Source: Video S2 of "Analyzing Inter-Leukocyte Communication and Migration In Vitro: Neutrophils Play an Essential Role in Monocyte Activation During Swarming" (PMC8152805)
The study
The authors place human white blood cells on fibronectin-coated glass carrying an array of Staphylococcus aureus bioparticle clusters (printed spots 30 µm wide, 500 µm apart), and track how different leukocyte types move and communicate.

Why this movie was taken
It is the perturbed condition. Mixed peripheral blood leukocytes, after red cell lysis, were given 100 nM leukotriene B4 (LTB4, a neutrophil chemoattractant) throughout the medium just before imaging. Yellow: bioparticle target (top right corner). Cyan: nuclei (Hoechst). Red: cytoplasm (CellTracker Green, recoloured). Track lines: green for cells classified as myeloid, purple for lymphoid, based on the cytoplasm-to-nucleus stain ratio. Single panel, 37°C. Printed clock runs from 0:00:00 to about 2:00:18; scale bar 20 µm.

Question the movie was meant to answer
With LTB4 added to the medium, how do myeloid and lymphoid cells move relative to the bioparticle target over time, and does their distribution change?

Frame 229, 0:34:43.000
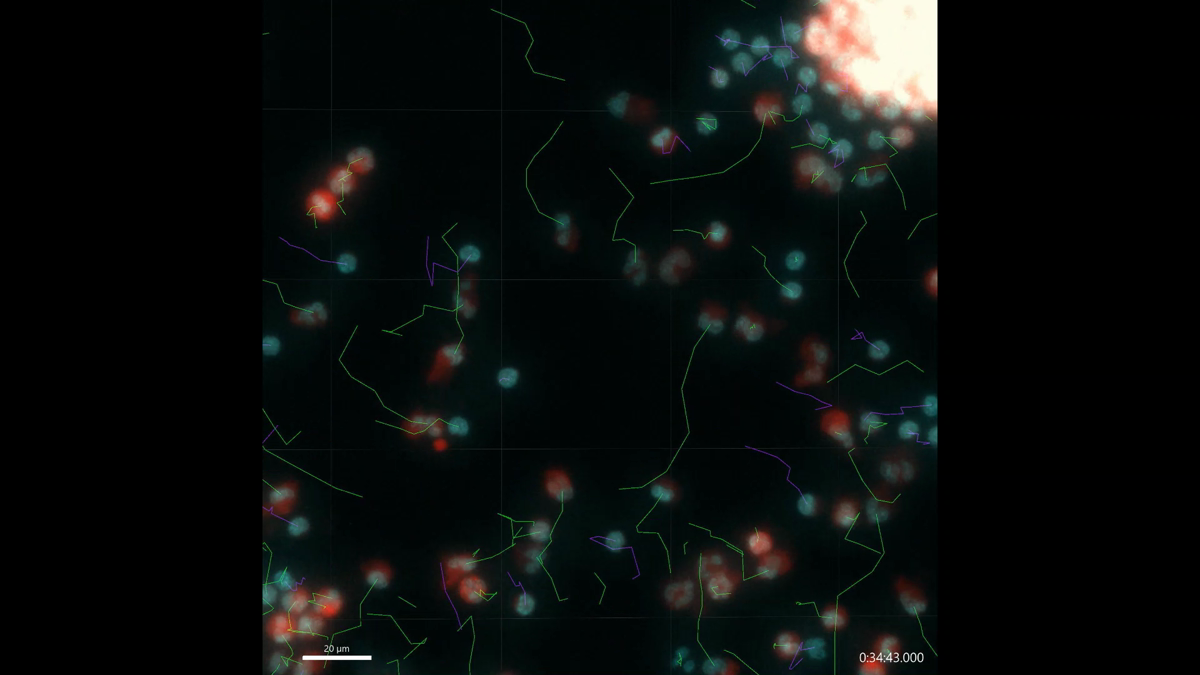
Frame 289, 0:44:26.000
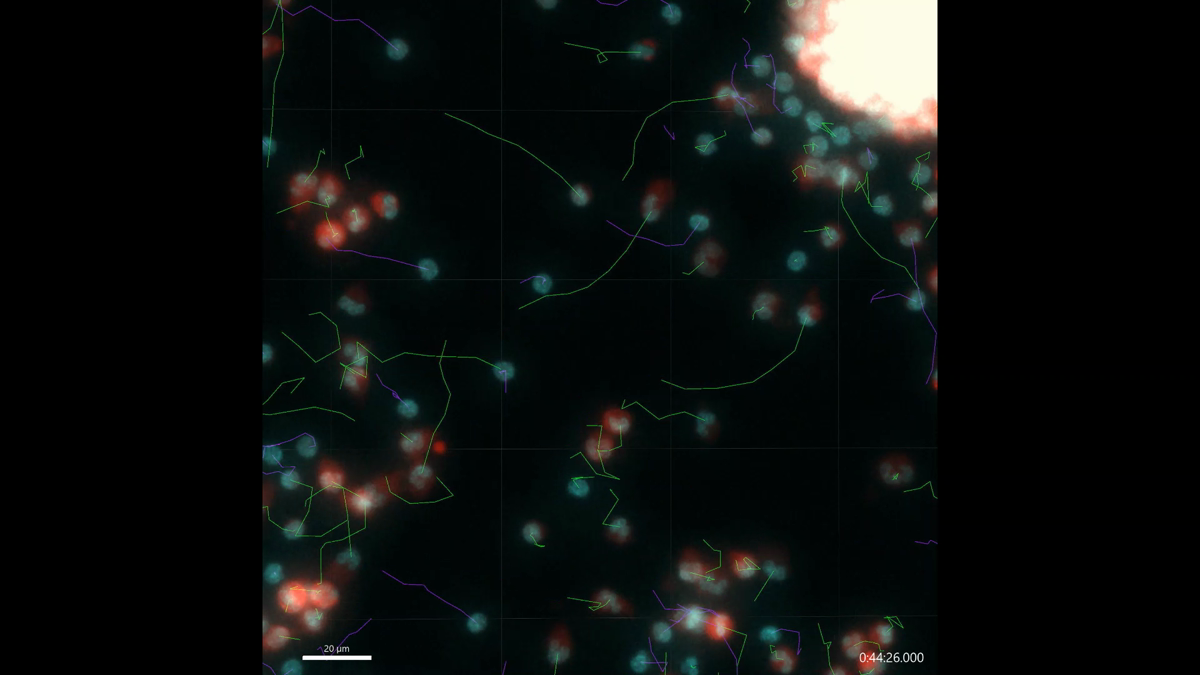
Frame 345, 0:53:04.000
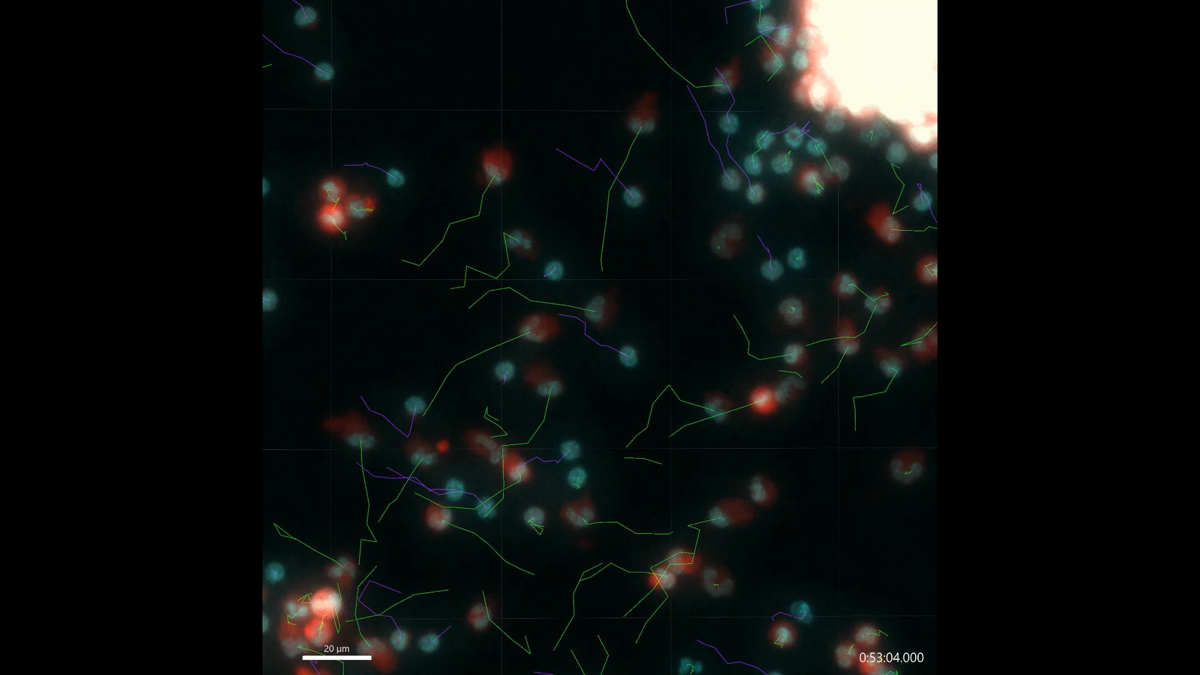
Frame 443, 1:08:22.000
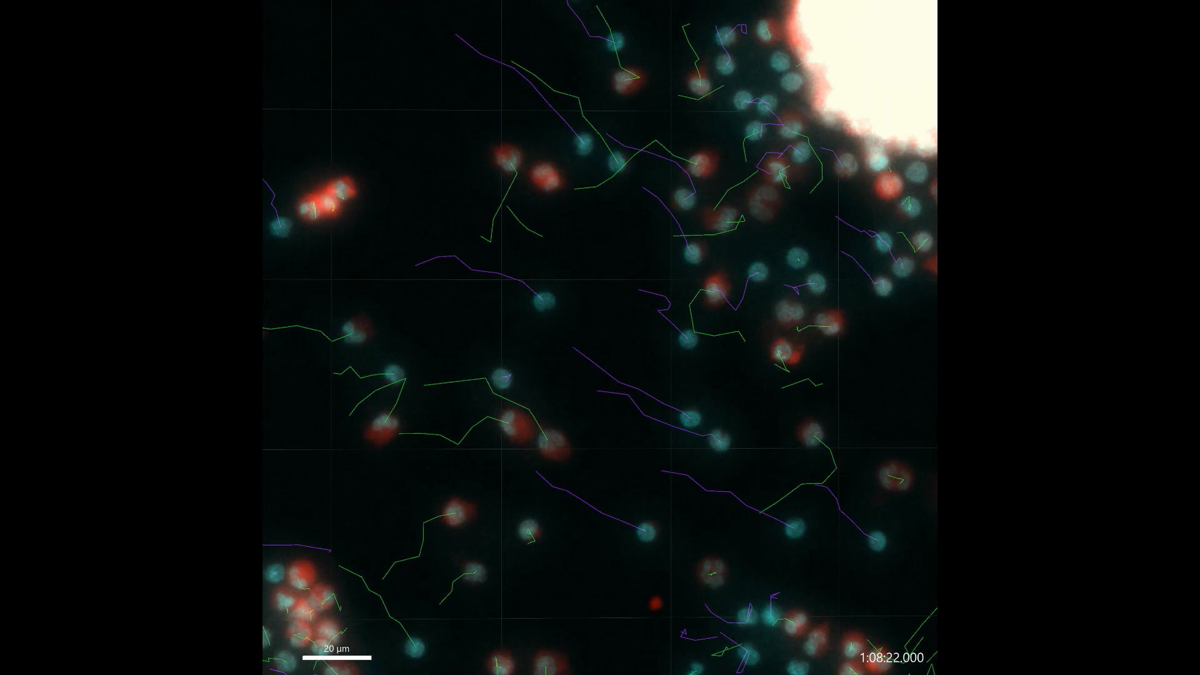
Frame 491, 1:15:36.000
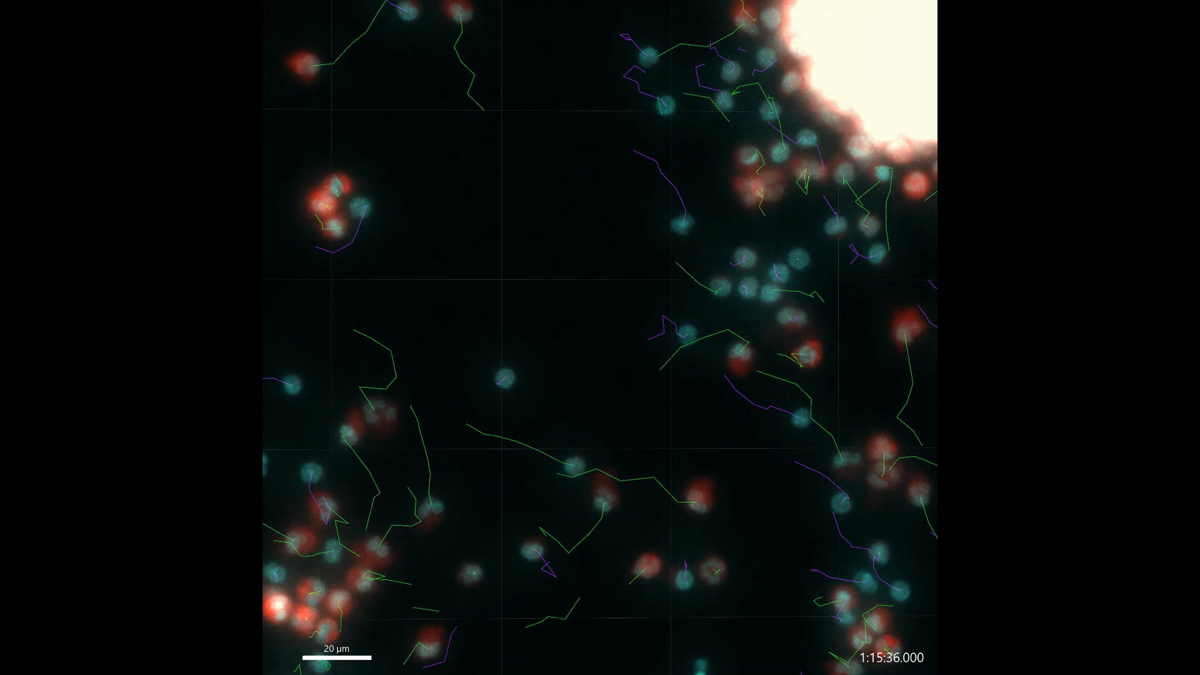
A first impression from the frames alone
The lymphoid patch forms around a compact-nucleus cell that had been anchored alone since about 0:30. A compact-nucleus cell glides in along a myeloid-labelled track, stops by 0:30:13, and occupies the same spot within a few micrometres in every later sampled frame to 2:00:18. It sits nearly alone for much of 0:33-1:08, apart from a neighbour lodged beside it around 0:54-0:58. From about 1:11 gliding cells stop around it until it lies inside the patch. The patch may therefore be seeded by a firmly adherent cell that catches others, rather than only by flow meeting the swarm. The fixed lymphoid cell left of centre gives a weaker parallel: gliders lodge beside it from about 1:22 and later leave. Durable capture near the swarm but transient capture far away would suggest that swarm products strengthen adhesion.

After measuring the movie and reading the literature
Stuck white cell beside swarm; seeding unproven
One white blood cell with a compact nucleus stays stuck at one spot beside a neutrophil swarm for about 90 minutes and similar cells later gather next to it, one of them staying for about 42 minutes, but other early neighbours left and this single case cannot show that the stuck cell started the gathering.

The tests that would decide this, adhesion block, known flow, cell markers and replicate swarms with and without a stuck cell, cannot be run on these movies. What follows is one cell, one patch, one movie.

White cells from blood were placed beside a printed bacterial spot with LTB4 in the medium. Neutrophils pile onto the spot and low-cytoplasm, compact-nucleus cells, mostly lymphocytes, collect beside the pile. The first reader saw one such cell stop early and proposed that it seeded the later patch.

The stuck cell is real. One track arrives at about 0:29 and holds its place to 2:00 with a single wobble of about 3 um, and close views show no replacement. Other low-red cells drift past meanwhile. Its lineage is unknown and its arrival trail was labelled myeloid.

Some evidence fits seeding. A cell lodges beside it at about 1:11 for about ten minutes, and another from about 1:18 to the end, about 42 minutes. From 0:50 it has about 1.1-1.2 contact neighbours, against 0.6-0.8 at random points equally far from the swarm; before 0:50 there is no excess. Strict stops after 1:11 within 10-30 um (9 of 229 steps) outnumber those elsewhere in the swarm band (1 of 158).

Other evidence does not. Two of three early members left, one of them settling 16-22 um away. Within 10 um, strict stops were 0 of 6 tracks before 1:11 and 1 of 4 after. Most visits last one to two minutes, and the share lasting five (2 of 13, 4 of 16) lies within the spread of other points, though track breaks shorten these. The densest part lies 9-19 um away in five of five late frames. Nine neighbours within 24 um were already present at about 0:57, and a nearly still lobed cell shares the patch.

A local excess shows that the patch is there, not why. A stuck cell in a place where cells gather anyway would give the same picture. The untreated movie hardly tests it: 13 fixed cells gained no shell, but one was near the swarm. Durable near and transient far rests on one stay each.

The paper already states that lymphoid cells accumulate at the swarm edge, and loose exchanging lymphocyte groups on fibronectin are known. I favour location plus ordinary contact, about 75%, and leave seeding at about 20%.

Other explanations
1. Anchor seeds the patch by capture (about 20%). For: order in time, 922 and then 912 lodging beside it, 912 for about 42 min, contact excess from 0:50. Against: 922 and 1020 left; 1020 settled 16-20 um away at the same time as 922; densest part is off-centre; slow-cell group linked to the anchor at 9.5 um is 1 at most samples, including the last ten minutes (cutoff-sensitive, as 912 sits at 7.7-10.8 um).
2. General contact slowing (part of the favoured view). For: loose stop rate 12-29% beside any stationary neighbour against 3-7% alone (all cells). Against: in compact cells two far bins gave 0/9 and 0/18; strict test near the swarm gave 0/21, 0/9 and 0/4 beside slow neighbours.
3. Swarm products make capture durable near and transient far (about 5%). For: 1 neighbour about 42 min near, 1 about 15 min far. Against: others near the anchor also left after about 10 min; n=1 far away.
4. Different cells in turn at the spot: excluded by the track and close views.

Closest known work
Nearest: PMC8152805 (opened): same movie, lymphoid accumulation at the swarm edge. Left as new: one anchored cell with a lasting neighbour, n=1.
PMC5895587 (opened in part): B cells on fibronectin form limited, unstable clusters with fusion and fission. Same: loose exchanging groups on fibronectin. Differs: B cells only, no swarm, 12 h.
PMC3281875 (opened in part): adherent neutrophil captures moving tumour cells under flow, on its downstream side. Here neighbours gather mainly to the lower left. Differs: defined shear, tumour cells.
PMC6143661, PMC7669268 (not opened, listings only): T-cell aggregation by LFA-1/ICAM-1; homotypic T-cell swarming.

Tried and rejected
Repeated file frames collapsed to 182 time points. Track lines suppressed by the minimum of green and blue. Loose stop test counts track fragments; stricter version has only 10 tracks at the anchor, low power. A check used a wrong S1 scale; bar reads 30 um, those S1 numbers discarded, a check corrected. My first draft said stays near the anchor and far away were alike (18.7 and 17.3 min) and that seeding was not supported; following track 912 showed a stay of about 42 min, so both statements are withdrawn. Not possible here: blocking adhesion, washing under known flow, lineage markers, and replicate swarms with and without a nearby stuck cell.

